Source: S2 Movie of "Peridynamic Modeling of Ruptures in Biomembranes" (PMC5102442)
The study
The authors combine confocal microscopy of artificial phospholipid membranes with computer simulations to ask how a double bilayer under tension behaves mechanically. Multilamellar lipid vesicles (soybean polar lipid extract) are placed on a silicon oxide surface in buffer containing 4 mM Ca2+. The lipid spreads by itself into a circular patch of two stacked bilayers separated by a very thin water layer: a lower (proximal) one fixed to the surface and an upper (distal) mobile one. There are no cells.

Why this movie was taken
It is one of three experimental recordings used for comparison with simulations. Single panel, seen from above. Red is the membrane stain TR-DHPE (excited at 594 nm, emission 600–700 nm), so it shows where labelled lipid is. Laser scanning confocal, 40x oil objective, recorded at 0.62 Hz (about 1.6 s per image). The printed clock runs from 1049.719 s to 1719.649 s; many file frames are repeats. No scale bar is visible in the supplied frames.

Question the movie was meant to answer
Does the membrane patch change over this late period, and if so where, when and with what shapes?

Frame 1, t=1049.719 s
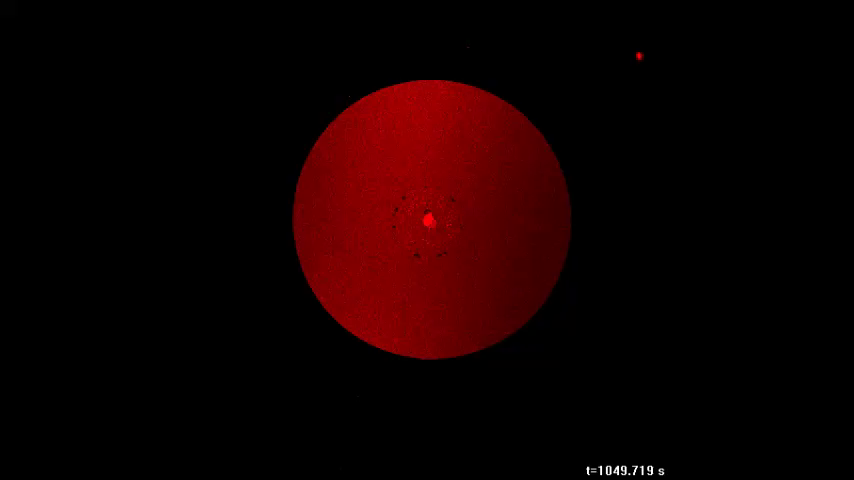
The system is a flat double bilayer fed by a multilamellar vesicle, with no cells or proteins involved. In patches like this, adhesion to silicon oxide, aided by Ca2+, pulls lipid out of the vesicle. The distal bilayer slides outward and rolls under at the rim to become proximal membrane fixed to the surface. Adhesion therefore stretches the distal sheet, while the vesicle's limited supply and friction across the thin water layer, including Ca2+ bridges between the bilayers, resist its flow. If tension exceeds what the distal membrane can bear, it should tear and expose the single proximal bilayer, which would carry roughly half the TR-DHPE signal. The experiment asks whether, where and in what shapes this happens.

At 1049.7 s the patch is still a broad, continuous sheet. Its smooth, nearly circular rim fits even spreading in all directions from the intensely labelled lipid at its centre, probably the remaining vesicle. The sheet shows no large rupture, and its gradual dimming toward one side more likely reflects uneven imaging than membrane loss. A loose ring of small, lipid-poor spots surrounds the centre, with bright specks inside it. These spots may be early pores or places where the bilayers are pinned; one frame cannot distinguish them, or show whether the rim is still advancing.

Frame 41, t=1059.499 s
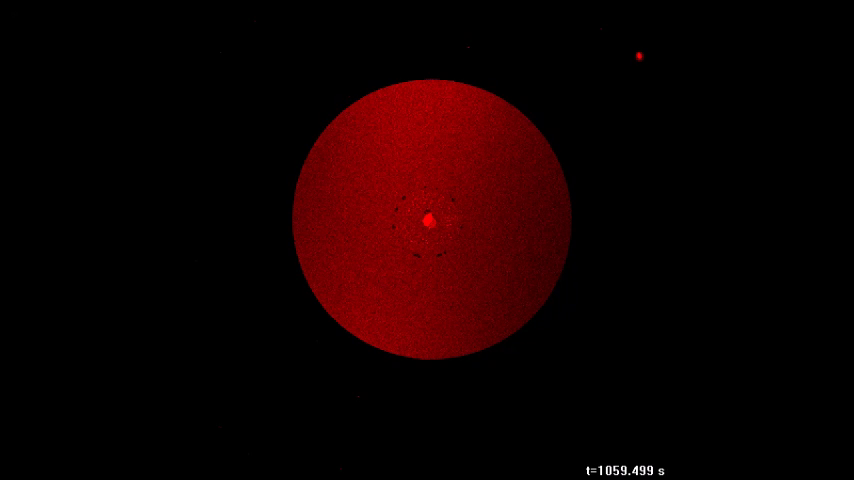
Adhesion is drawing the double bilayer outward, slowly and evenly, while the distal membrane stays untorn. The rim advances by about 0.3% of the patch radius in these ten seconds, by nearly the same amount on every side. Lipid is therefore still flowing from the centre to the edge, and the slow pace would fit adhesion's pull being nearly balanced by the limited lipid supply and by friction between the bilayers.

The lipid-poor spots around the central lipid keep their positions and show no clear growth, so they are lasting features of the membrane rather than noise. If they are pores, they are neither opening nor resealing measurably; Ca2+ bridges or other pinning probably hold their edges. Several lie elongated along the ring, as slits would if opened by outward pull, but they could equally be fixed defects left around the vesicle. The grainier sheet reflects image compression, not a new lipid texture.

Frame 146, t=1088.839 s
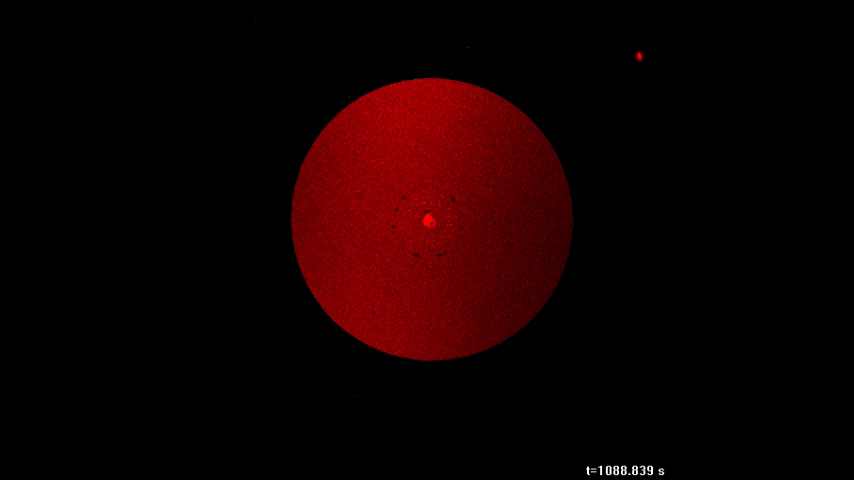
Adhesion keeps pulling the double bilayer outward, slowly. The rim has advanced almost equally in all directions, enlarging the patch radius by roughly 1% (area by about 2%) in 29 s, with no change of pace. The even advance fits uniform adhesion, with friction between the bilayers and limited supply from the vesicle probably setting the slow speed.

The lipid-poor spots around the vesicle do not move with this expansion. If the distal sheet rolls under at the rim and is replenished from the centre, lipid at the ring should slide outward several times farther than the rim did, carrying any free pores along. Their fixed positions therefore favour defects in the proximal bilayer or pinned pores that lipid flows around, unless slight stretching supplied the new area. They show no sustained growth, and the distal membrane shows no large rupture, so its tension is apparently still below what would drive one.

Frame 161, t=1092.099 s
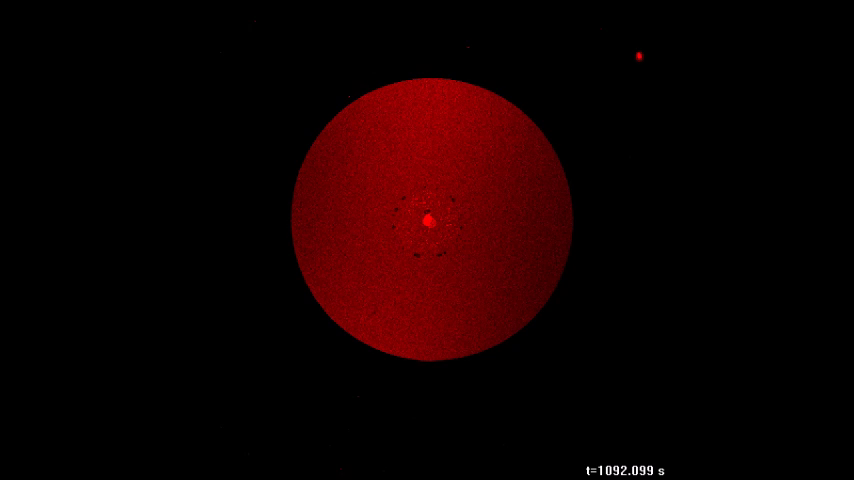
The double bilayer keeps its form over these 3.3 s: the distal sheet does not tear, and the rim does not measurably advance. That does not mean spreading has stopped, because at the earlier creep rate the radius would grow by only about 0.1%, too little to resolve here. The lipid-poor spots around the vesicle also stay in place without sustained growth, so the membrane is neither opening nor resealing them on this timescale.

The TR-DHPE signal does shift broadly, falling somewhat on the formerly brighter flank and recovering on the dim one, but the change is smooth and has no edge. A ruptured distal membrane should instead leave a sharply bounded area at about half the signal. Lipid also could not plausibly redistribute across the whole patch in seconds, so this probably reflects changing focus or illumination, which strengthens the earlier reading of the gradient as uneven imaging.

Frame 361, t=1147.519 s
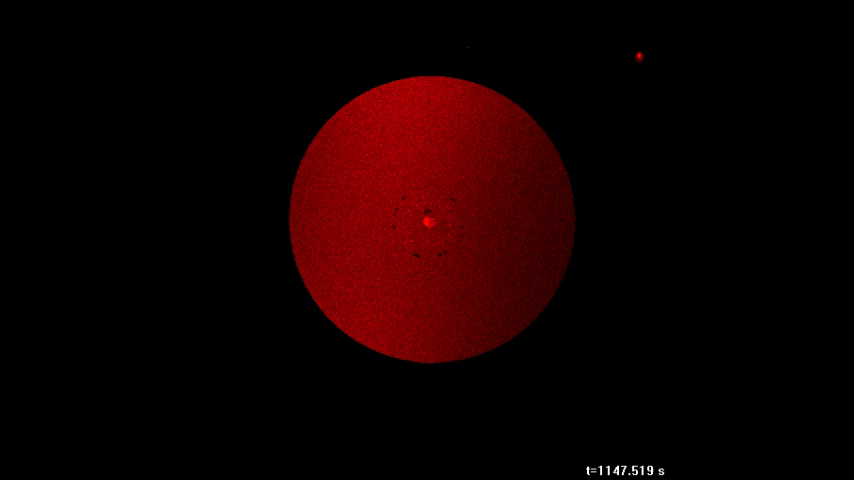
Adhesion keeps drawing the double bilayer outward at close to its earlier pace: the patch radius grows about 1.5% (area about 3%) in 55 s, evenly around the rim. Lipid is therefore still reaching the edge, and the central vesicle now shows the cost. Its bright lump shrinks steadily from about 1105 s to roughly half its area, while the lipid-poor spot beside it about doubles. The vesicle is probably giving up lipid; a focus change is unlikely, because a separate lipid deposit off the patch stays equally bright and compact.

The other spots around the vesicle stay in place without clear growth. Stretching is now a poor explanation for the new area: covering all the growth since the start, including newly laid proximal membrane, would strain the distal sheet by roughly 10%, whereas lipid bilayers usually rupture at a few percent. Lipid probably flows past these spots, which favours pinned pores or proximal defects. The TR-DHPE gradient steepens but remains smooth, so the distal sheet shows no large rupture.

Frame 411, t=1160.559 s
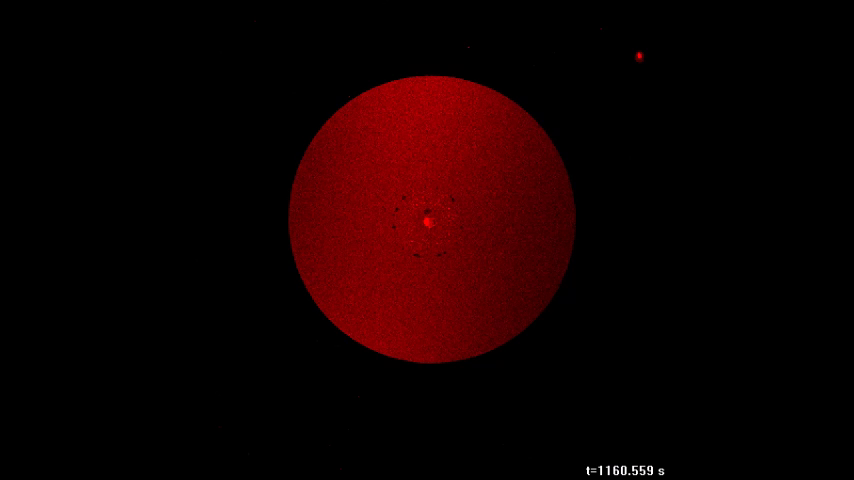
The double bilayer stays intact and keeps spreading over these 13 s. The rim advances about 0.3% in radius, evenly on all sides and at close to the earlier pace, so adhesion is still drawing lipid outward.

The central vesicle goes on paying for this: its lump loses roughly another 15% of its excess signal, although the lipid-poor spot beside it widens no further. The vesicle is therefore probably still being drained. The other spots hold their positions, and their contrast only flickers, with no lasting opening or resealing, as expected for pinned pores or proximal defects.

The TR-DHPE signal falls on one flank without a sharp boundary, so this is probably uneven imaging again. Tension in the distal sheet has still not driven a large rupture.

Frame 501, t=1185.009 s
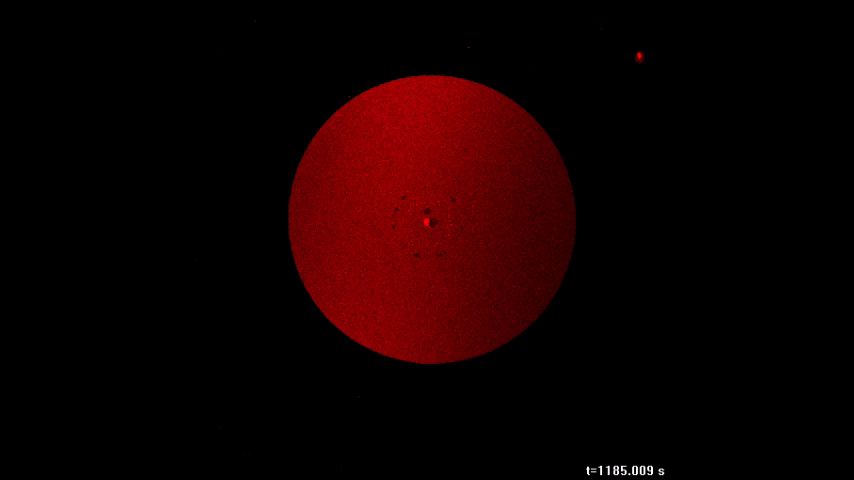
The vesicle is visibly losing lipid on one flank, and a hole is replacing it. Its bright lump first thins on that side around 1169 s, a distinct lipid-poor spot stands there by 1172 s, and the spot then widens and rounds up by 1185 s. The lump loses about half of its remaining excess signal, nearly all of it by about 1175 s, which strengthens the idea that adhesion is draining the vesicle.

Outward pull has probably used up the lipid stacked there and opened a pore in the distal sheet. The rounded outline fits line tension smoothing a free edge, and the remaining TR-DHPE signal fits proximal membrane beneath. Alternatively, the departing lipid simply uncovered an older defect.

The neighbouring spot also enlarges, by roughly 60%, while the outer ring stays fixed, so loss is concentrated where lipid is supplied. The rim now slows as well: it gains only about 0.3% in radius in 24 s, half the earlier average pace, and creeps at about a third of that pace by the end. Spreading is therefore probably becoming limited by supply. The wider distal sheet remains intact: this local opening has not become a large rupture.

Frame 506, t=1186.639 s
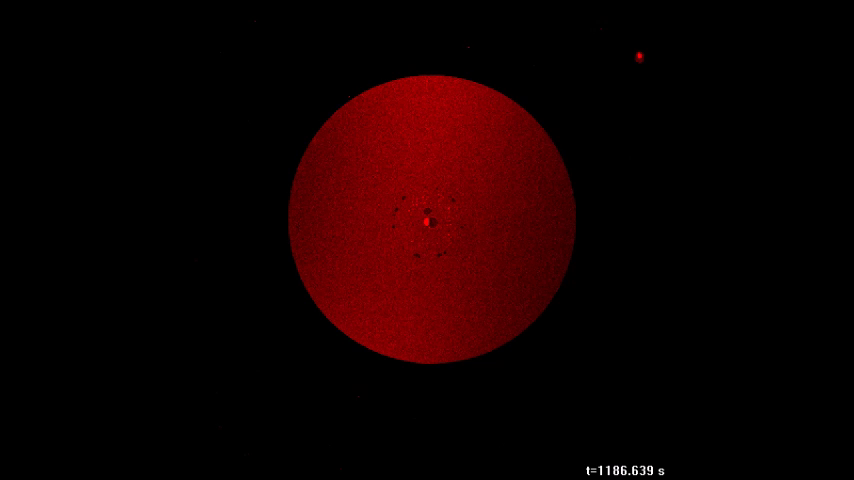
The double bilayer does not measurably change over this single imaging step of 1.6 s. The hole beside the vesicle keeps its rounded outline and about the same size, and the remaining vesicle lipid stays compact next to it. The hole therefore neither reseals nor runs away. In free-standing vesicles, by contrast, pores under strong tension can open within a fraction of a second. If this is a pore in the distal sheet, friction against the proximal bilayer and Ca2+ pinning probably slow its edge, or local tension is only slightly above the line tension closing it.

The neighbouring spot looks marginally rounder, but within frame-to-frame flicker. The outer ring and the rim stay in place, as expected for so short a time. TR-DHPE signal drops on one flank and rises on the opposite one, again smoothly and too fast for lipid transport across the patch, so this is not rupture but probably uneven imaging.

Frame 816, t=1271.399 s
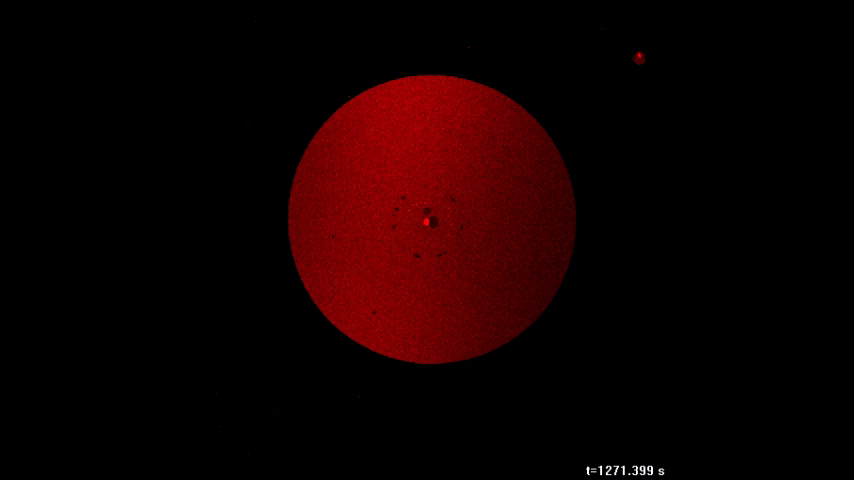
The double bilayer has almost stopped spreading and begins to open at outlying places. The rim adds only about 0.1% to the patch radius in these 85 s, mostly before 1215 s, whereas the earlier creep would have added about 2%. The stall follows the thinning of the vesicle lump, and the bright specks inside the ring also become fewer, so a shrinking lipid supply probably now balances adhesion's pull.

Two small lipid-poor spots become distinct on one side, about 70–75% of the way to the rim. Very faint dim marks have stood at exactly these points since the recording began, and they deepen from about 1215–1230 s. Because the marks stayed put while the sheet spread past them, they are probably defects or pins at which the stretched distal sheet now opens. Their slow growth suggests that friction and Ca2+ bridges hold their edges.

Beside the vesicle, the hole enlarges gradually, by about half, and stays round while the remaining lipid lump barely changes. The dim signal inside still fits intact proximal membrane. No large rupture has followed.

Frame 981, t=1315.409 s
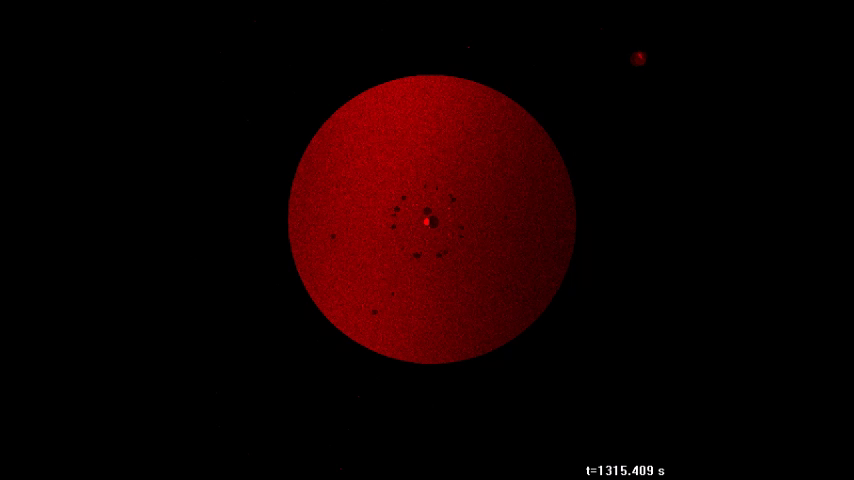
Tension in the stalled double bilayer is now being relieved by many small openings rather than one tear. The rim stays put, while the two outlying pores widen gradually and several lipid-poor spots in the ring enlarge, clearly from about 1300 s. Small new spots appear beside older ring members, and a tiny one near the lower outlying pore may be another, though it is distinct only at the end. Sustained growth of the ring spots makes fixed proximal defects less likely than I suggested and favours pores in the distal sheet, long held by pinning. They remain separate and compact, so friction and Ca2+ bridges probably still slow their edges.

The hole beside the vesicle and the remaining lipid lump hardly change, so opening has shifted outward from the source. A separate small lipid deposit off the patch widens as its bright core weakens, probably spreading on the oxide. The surface there still adheres, so the main patch's stall more likely reflects limited supply and resistance.

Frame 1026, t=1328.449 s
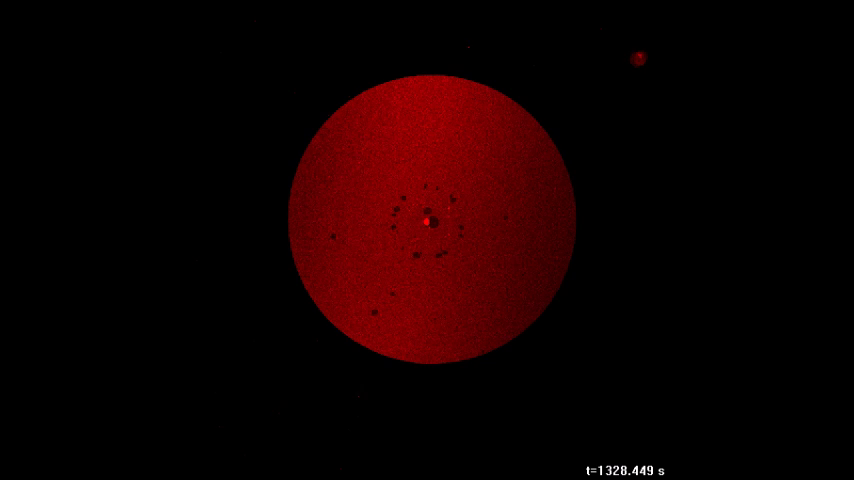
The stalled double bilayer keeps opening at scattered weak points. The tiny spot near the lower outlying pore persists and widens, so it is probably a new pore, as suspected. Another spot, about halfway to the rim on the opposite flank, was barely detectable at 1315 s and now recurs more clearly. Because openings form on both sides, tension is probably widespread in the distal sheet, with local weakness or pinning choosing the sites.

In the ring, small spots beside older ones become more distinct, and two close pairs now nearly touch or join. Merging would shorten the total free edge and so save line-tension energy, but the resolution cannot show whether a thin membrane strip still separates them.

The rim, the central hole and the vesicle lump do not measurably change. The newly opened area is only about 0.1% of the patch, so the lipid it frees could relax the sheet or feed the rim without visible advance. No large rupture follows.

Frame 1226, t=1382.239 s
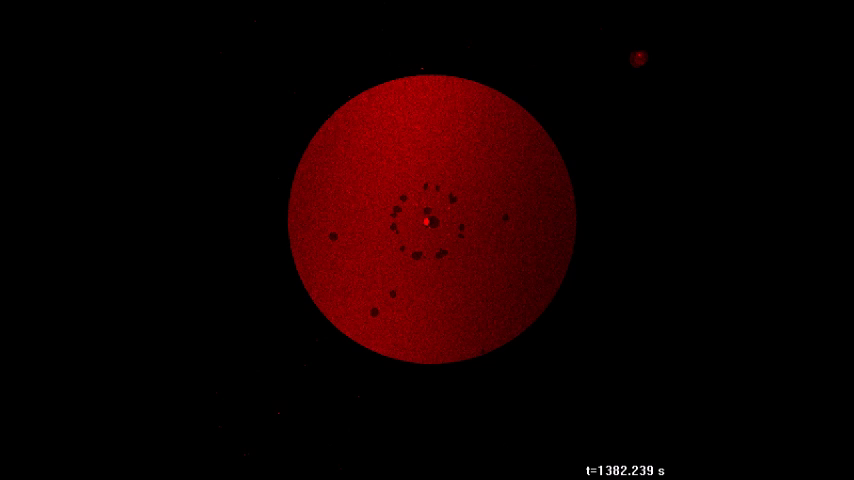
The distal sheet keeps relieving its tension through many slowly widening pores. The outlying ones grow most clearly: over these 54 s the two older ones gain about two- to two-and-a-half-fold in area, and the two younger ones, near the lower pore and on the opposite flank, about threefold or more. The spot on the opposite flank is distinct by about 1364 s, confirming it as a probable pore. These isolated pores are already fairly round, as expected if line tension smooths their edges.

In the ring, several spots enlarge and a few small ones become distinct, while the close pairs join into lobed openings. Their failure to round up suggests that pinning or friction holds the edges, or that a thin strip remains. The hole beside the vesicle hardly changes, perhaps because the surrounding ring pores have relaxed tension there.

A faint small spot close to the rim deepens steadily through the interval and may be another pore. The rim itself moves by less than 0.1% of the radius: the opened area is only about half a percent of the patch, too little to drive visible spreading.

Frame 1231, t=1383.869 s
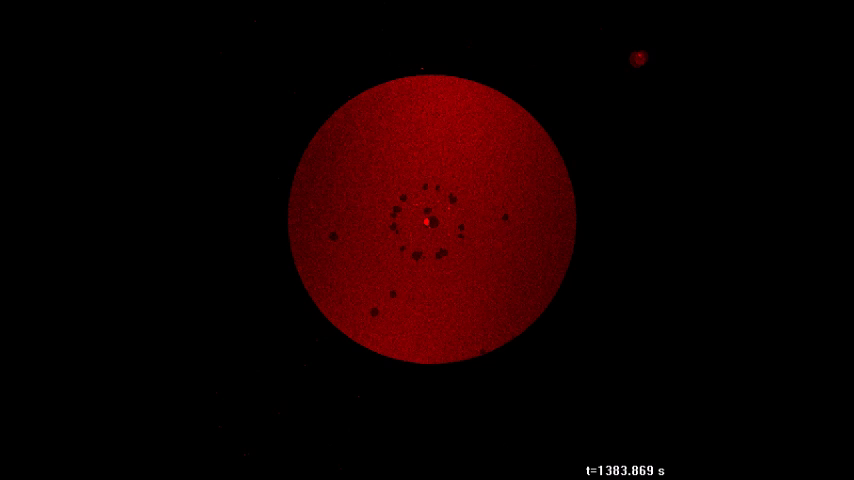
The double bilayer does not measurably change over this single 1.6 s step: no pore opens, reseals or tears outward, and the rim stays put. This does not mean that the pores have stopped. At the recent pace, even the fast-growing far pore would gain only about 2% in area, or 1% in radius, which is too little to resolve. The sheet is therefore still probably relaxing by slow creep, with no sudden jump between images.

The joined ring openings keep their lobed outlines, as expected if pinning or friction holds their edges against line tension. The small spot near the rim persists in the same place, which modestly supports a real pore or defect there rather than noise.

TR-DHPE signal falls on the flank with the far pore and rises on the opposite one, smoothly and too fast for lipid transport across the patch. This is again probably uneven imaging, not loss of the distal sheet.

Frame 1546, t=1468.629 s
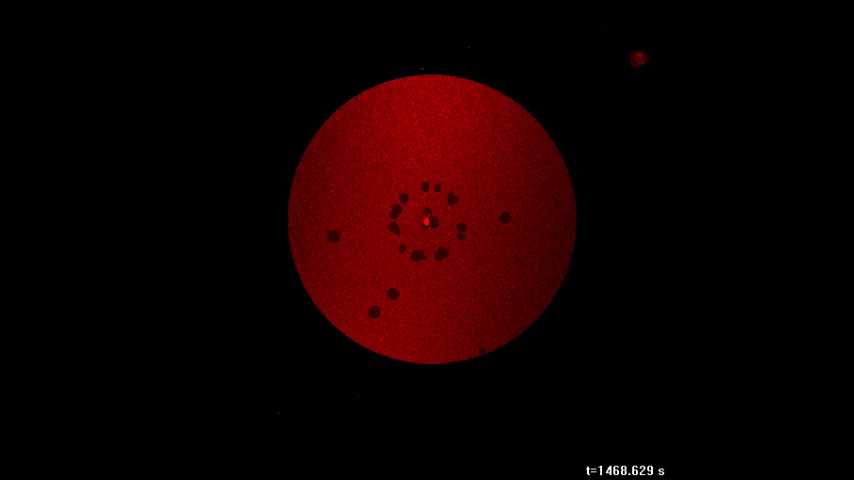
The distal sheet keeps tearing at many separate points, gradually rather than in jumps, and the rim begins to creep outward again. All four larger isolated pores widen and stay round. The smaller of the two lower ones grows fastest, roughly tripling in area, so these pores now have similar sizes despite unequal starts. Their round outlines fit line tension smoothing free edges, while the slow growth suggests friction against the proximal bilayer. The spot near the rim also enlarges in place, making it a probable pore.

In the ring, neighbouring openings on the vesicle's far-pore side coalesce, and the pair opposite now touch or nearly so. Their lobed outlines fit pinned or slowly relaxing edges. The hole beside the vesicle no longer grows, but from about 1400 s a second small one opens on the other flank of the lump. The lump itself does not shrink, so this is probably a new opening in the sheet rather than lipid leaving the vesicle.

Newly opened area is roughly 1% of the patch. The rim gains about 0.15% in radius, which would take about 0.6% of the patch as lipid if both layers are laid down, so the pores can supply it. They uncover membrane of lower but persistent signal, fitting an intact proximal bilayer.

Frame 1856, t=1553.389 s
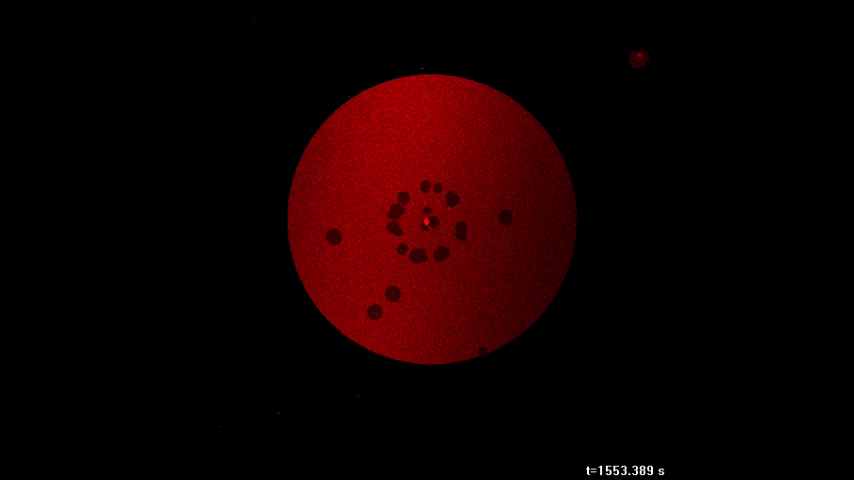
The distal sheet now relieves tension mainly by widening its existing pores; no new pore clearly opens. Nucleating a pore needs more tension than enlarging one, so the open pores probably keep the sheet below that threshold.

The four large isolated pores widen steadily, each by about two-thirds to nine-tenths in area, with no jump. Three stay nearly round, while the one opposite the far pore remains about 10% longer across the radial direction than along it, as it has been since it was large enough to measure. Line tension may therefore not control every edge equally; uneven friction or pinning is possible.

In the ring, the pair on that same flank is joined early in the interval but keeps a waist that slowly fills, while other joined openings broaden and partly smooth their lobes. Membrane strips still separate most neighbours, so no continuous tear has formed.

Beside the vesicle, the older hole hardly grows, but the newer one on the lump's other flank widens by roughly half. Newly opened area is about 1.5% of the patch. The rim advances about 0.2% in radius, which that lipid could supply to both layers with some left over to relax the sheet.

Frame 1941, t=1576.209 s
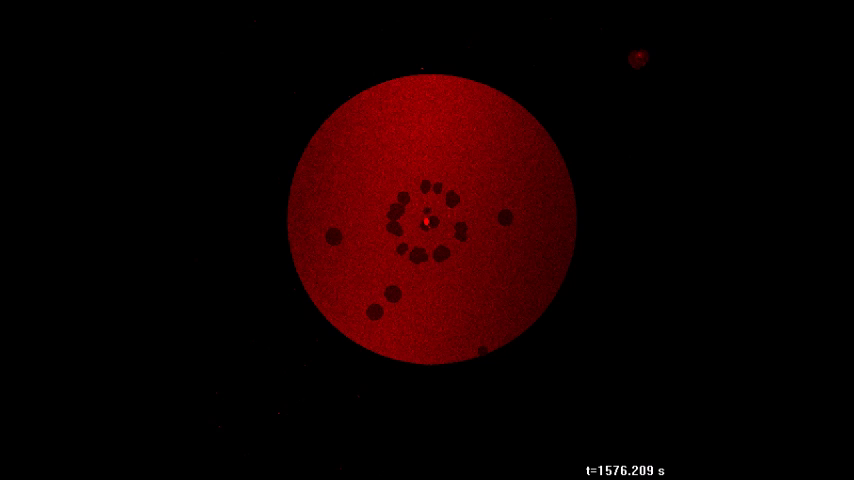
The distal sheet keeps relaxing by slowly widening pores it already has. The large isolated ones gain about 13–18% in area over these 23 s, at the previous edge speed, and no new pore clearly opens. Edge friction against the proximal bilayer, with lipid moving away only slowly, probably sets this steady rate; a runaway tear would accelerate.

The pore opposite the far pore keeps its slight elongation across the radial direction, about 10%, so the cause is lasting: uneven pinning or drag there remains possible.

The ring openings together widen by about 11%, a little less than the isolated pores. On the far-pore side, two neighbours now make contact through a narrow neck where the signal has fallen to pore level, so the strip between them has probably given way. No abrupt retraction follows. The merged pair opposite keeps its waist in proportion as it widens, so rounding after a merger is slow. Most other neighbours remain separated by membrane strips. Around the vesicle nothing clearly changes, and the rim creeps by less than 0.1% of the radius, as expected for so little newly freed lipid.

